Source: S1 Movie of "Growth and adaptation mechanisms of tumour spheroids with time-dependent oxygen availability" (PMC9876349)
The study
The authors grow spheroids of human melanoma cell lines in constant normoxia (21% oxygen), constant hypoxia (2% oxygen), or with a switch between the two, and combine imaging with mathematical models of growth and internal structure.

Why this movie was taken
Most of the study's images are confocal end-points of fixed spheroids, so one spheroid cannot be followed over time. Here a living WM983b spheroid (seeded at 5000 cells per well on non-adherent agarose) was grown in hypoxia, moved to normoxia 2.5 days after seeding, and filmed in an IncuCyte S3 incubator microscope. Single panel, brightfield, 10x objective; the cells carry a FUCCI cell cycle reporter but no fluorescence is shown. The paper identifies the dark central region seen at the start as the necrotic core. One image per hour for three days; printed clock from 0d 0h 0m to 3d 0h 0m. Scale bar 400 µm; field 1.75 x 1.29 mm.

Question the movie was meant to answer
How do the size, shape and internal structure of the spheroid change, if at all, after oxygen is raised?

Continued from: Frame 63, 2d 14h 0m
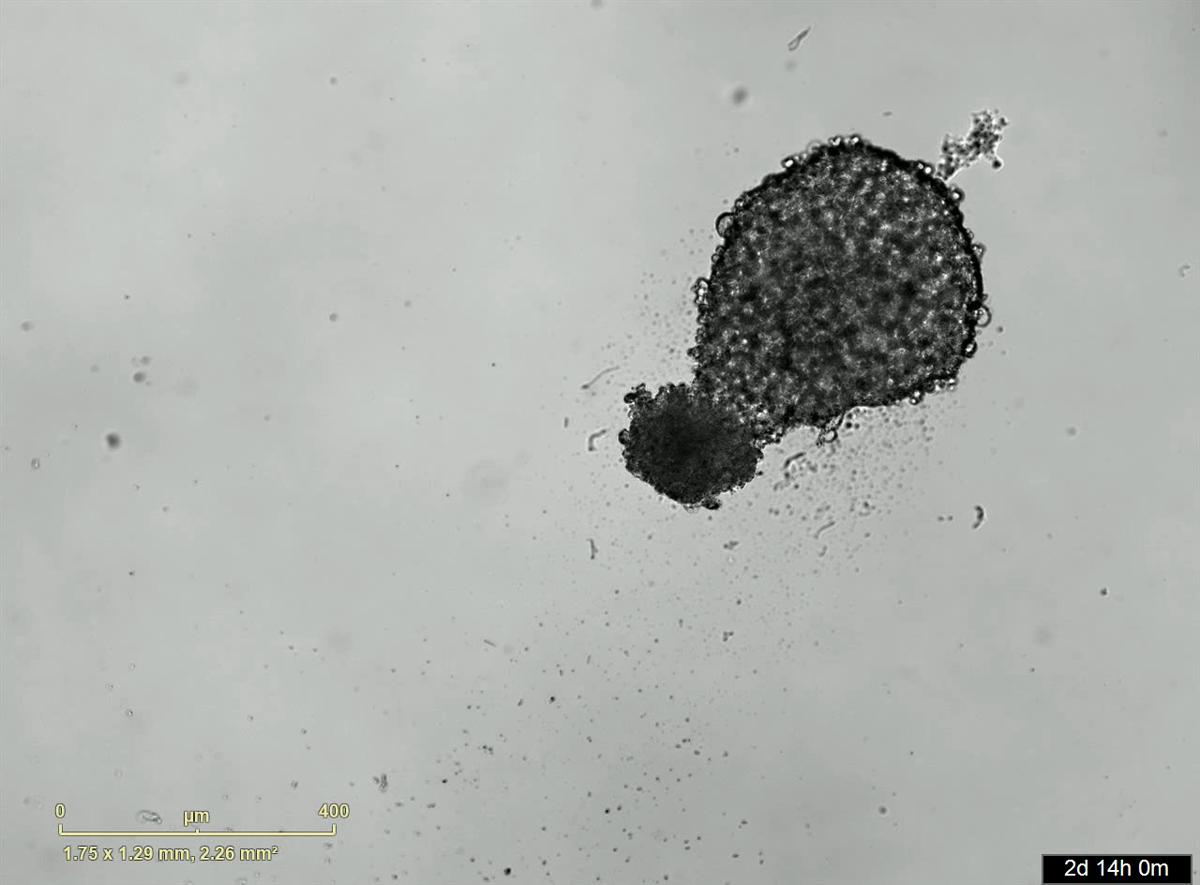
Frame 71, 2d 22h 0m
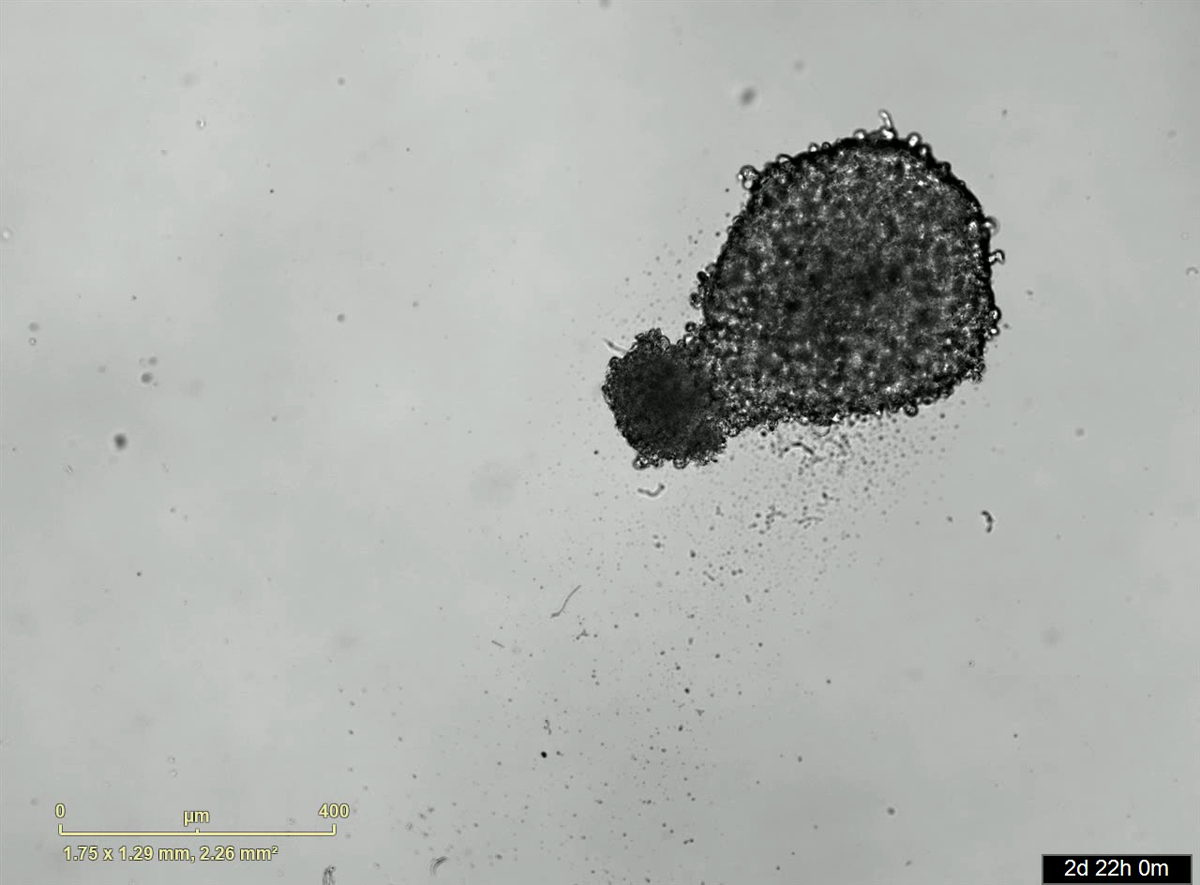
The living tissue still holds the dead core instead of releasing it, and keeps growing. The two lobes rock together through roughly 15–20°, back and forth, ending about 10–15° from where they began. Through this the neck reads about 140–160 µm, if anything wider than before, so pinching has stalled for over half a day. The core lobe, about 200 by 165 µm, keeps its rough, beaded edge and releases no visible material.

The projected area rises by about 6% over the eight hours, nearly evenly through the rocking, and the living mass widens from about 400 to 420–430 µm. A roll alone, my earlier explanation for its broadening, cannot easily produce so steady a gain. Proliferation at higher oxygen is likely, though flattening or rounding up could contribute.

The middle of the living mass darkens gradually while its outer zone does not, and by about 19h this reads as a diffuse darker zone without a sharp edge. When the mass was some 340 µm wide, two days after the switch, its middle was no darker than its flanks. Thicker tissue could still explain it; an early oxygen-starved centre is possible but unproven. More rounded cells bead the margin. The loose clump beside the far pole dwindles and disappears between 20h and 22h, whether dispersed, displaced or incorporated.

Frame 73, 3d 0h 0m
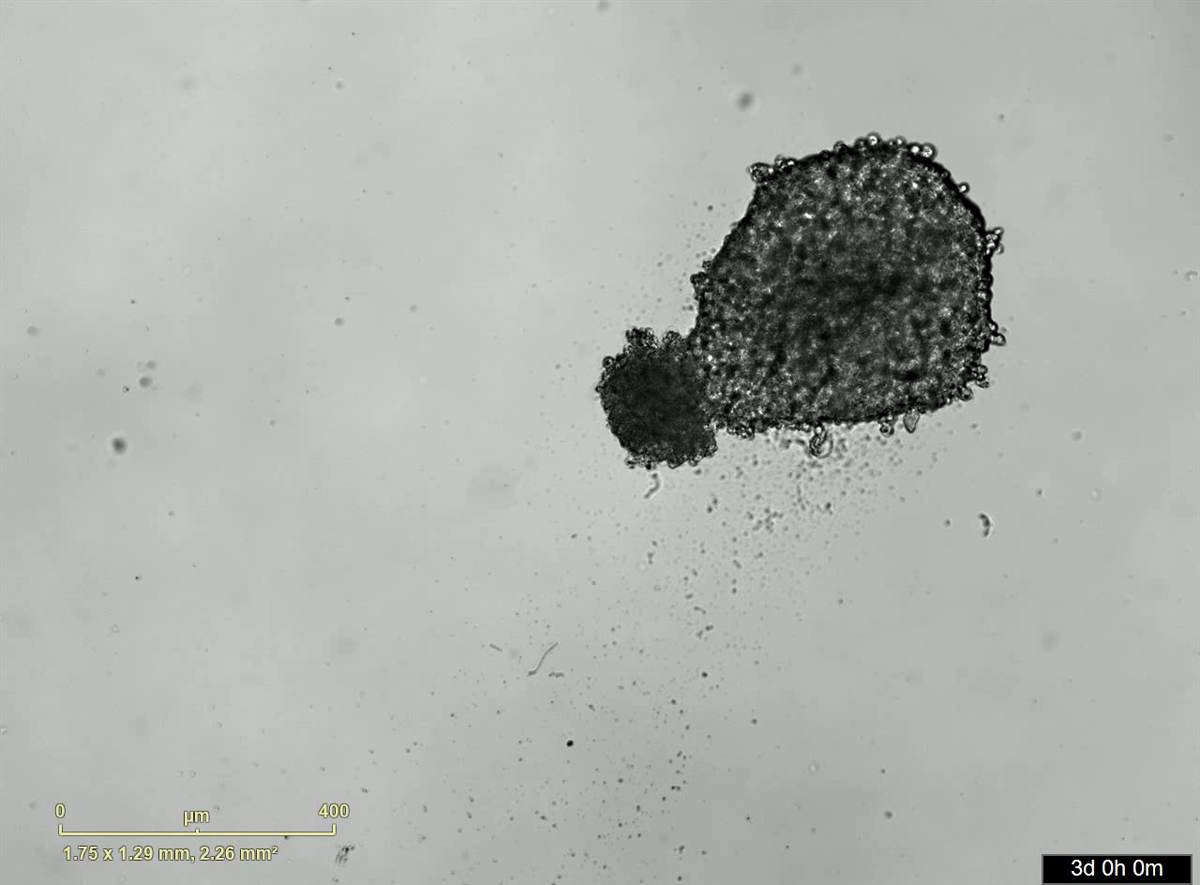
The living tissue ends the film still holding the dead core, with its polar structure intact and pinching still stalled. The neck reads about 145–155 µm, and its lower notch looks sharper while the axis shifts only a few degrees. The core lobe, about 170 by 200 µm, keeps its rough, beaded edge, and no material visibly escapes, yet it has become much paler than the black mass that first budded out, so dense contents have probably loosened, dispersed or been infiltrated by cells. A few swollen bodies appear along the living mass's lower flank by the last hour, probably blebs or loosening cells.

The darker zone persists and looks somewhat more distinct near the centre of the living mass. As this mass is now 430–440 µm wide, a new oxygen-starved centre is plausible, but thickness alone could also darken it.

Over three days at higher oxygen, living cells displaced the old core, which lost opacity without any visible burst of material. The outline now covers about twice its original area. Depending on its unseen depth, the living mass has about two to nearly three times the volume of the living tissue at the switch, so net proliferation is very likely.

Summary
Melanoma cells in a spheroid share oxygen that diffuses in from the medium, so under hypoxia the opaque centre, which the paper identifies as necrotic, lay about 70 µm beneath the surface. After the switch, living tissue probably held together by cell–cell adhesion displaced this core as a body. By 0d 14–18h the core sat at one pole, and it kept moving outward, from about 70 to 135 µm off-centre by 1d 10h, keeping its place in the tissue through the abrupt reorientation at 1d 4h, when the plate was probably handled. Its cover thinned by 1d 10h, notches deepened from 1d 14h, and by 2d 6h a neck of about 120–130 µm joined two lobes. Pinching then stalled, and the neck later read 140–160 µm. The spheroid grew throughout: its projected area rose about 20% in 18 h, a third by 1d 10h and twofold by 3d 0h, probably through proliferation. The core lobe stayed attached to the end and grew paler, with no visible burst of material.

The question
Largely. Shape and internal structure clearly change: a concentric, round spheroid (0d 0h) becomes polar (0d 23h), budded (1d 19h) and two-lobed (2d 11h, 3d 0h). The old core is displaced and partly loses its opacity, but is not visibly expelled into the medium. Size increases from the first day; by 3d 0h the living mass alone is wider than the original spheroid (about 430–440 against 330–345 µm). Volume is less certain, because rolling and unseen depth intervene. The movie cannot show that oxygen caused these changes: it follows one spheroid, with no record before the switch and no companion kept in hypoxia. The outcome also varies. In the paper's S2 Movie a WM983b spheroid re-oxygenated at 5.5 days grows while its core moves to the edge without leaving as a single object; in S3 Movie a WM164 spheroid starts shedding dark material from its side within about 10 h. Without fluorescence, viability and cell cycle state remain unknown.

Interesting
1. The core moved off-centre many hours before the surface notched, while living tissue deepened on the opposite side. Living cells may exclude dead material they grip poorly, through adhesion and contractility, or lopsided growth may leave it behind. The sequence is clear; the mechanism is a guess. Film matched spheroids kept in hypoxia, block proliferation, and separately block myosin II or cadherins after reoxygenation.

2. The neck stopped narrowing while the core lobe grew steadily paler and kept a beaded edge. Matrix or remaining living cells may tether it, and its contents may be loosening or being recolonised. The stall is fairly certain; the paling is real relative to the neighbouring living tissue, which did not brighten, but its cause is open. Use viability dyes, the FUCCI channels, sections stained for matrix and local matrix digestion.

3. The middle of the living mass darkened gradually during the third day, distinctly by about 2d 19h. It could be a new oxygen-starved or necrotic centre, as the tissue outgrew diffusion even at 21% oxygen. In S2 Movie the authors report new necrotic matter at the centre of a growing re-oxygenated spheroid, and WM983b spheroids kept in normal culture also develop necrotic cores as they enlarge (PMC8741212). My confidence is moderate at best, because greater thickness could also darken it. Compare pimonidazole, death markers and oxygen-probe readings before and after it appears.

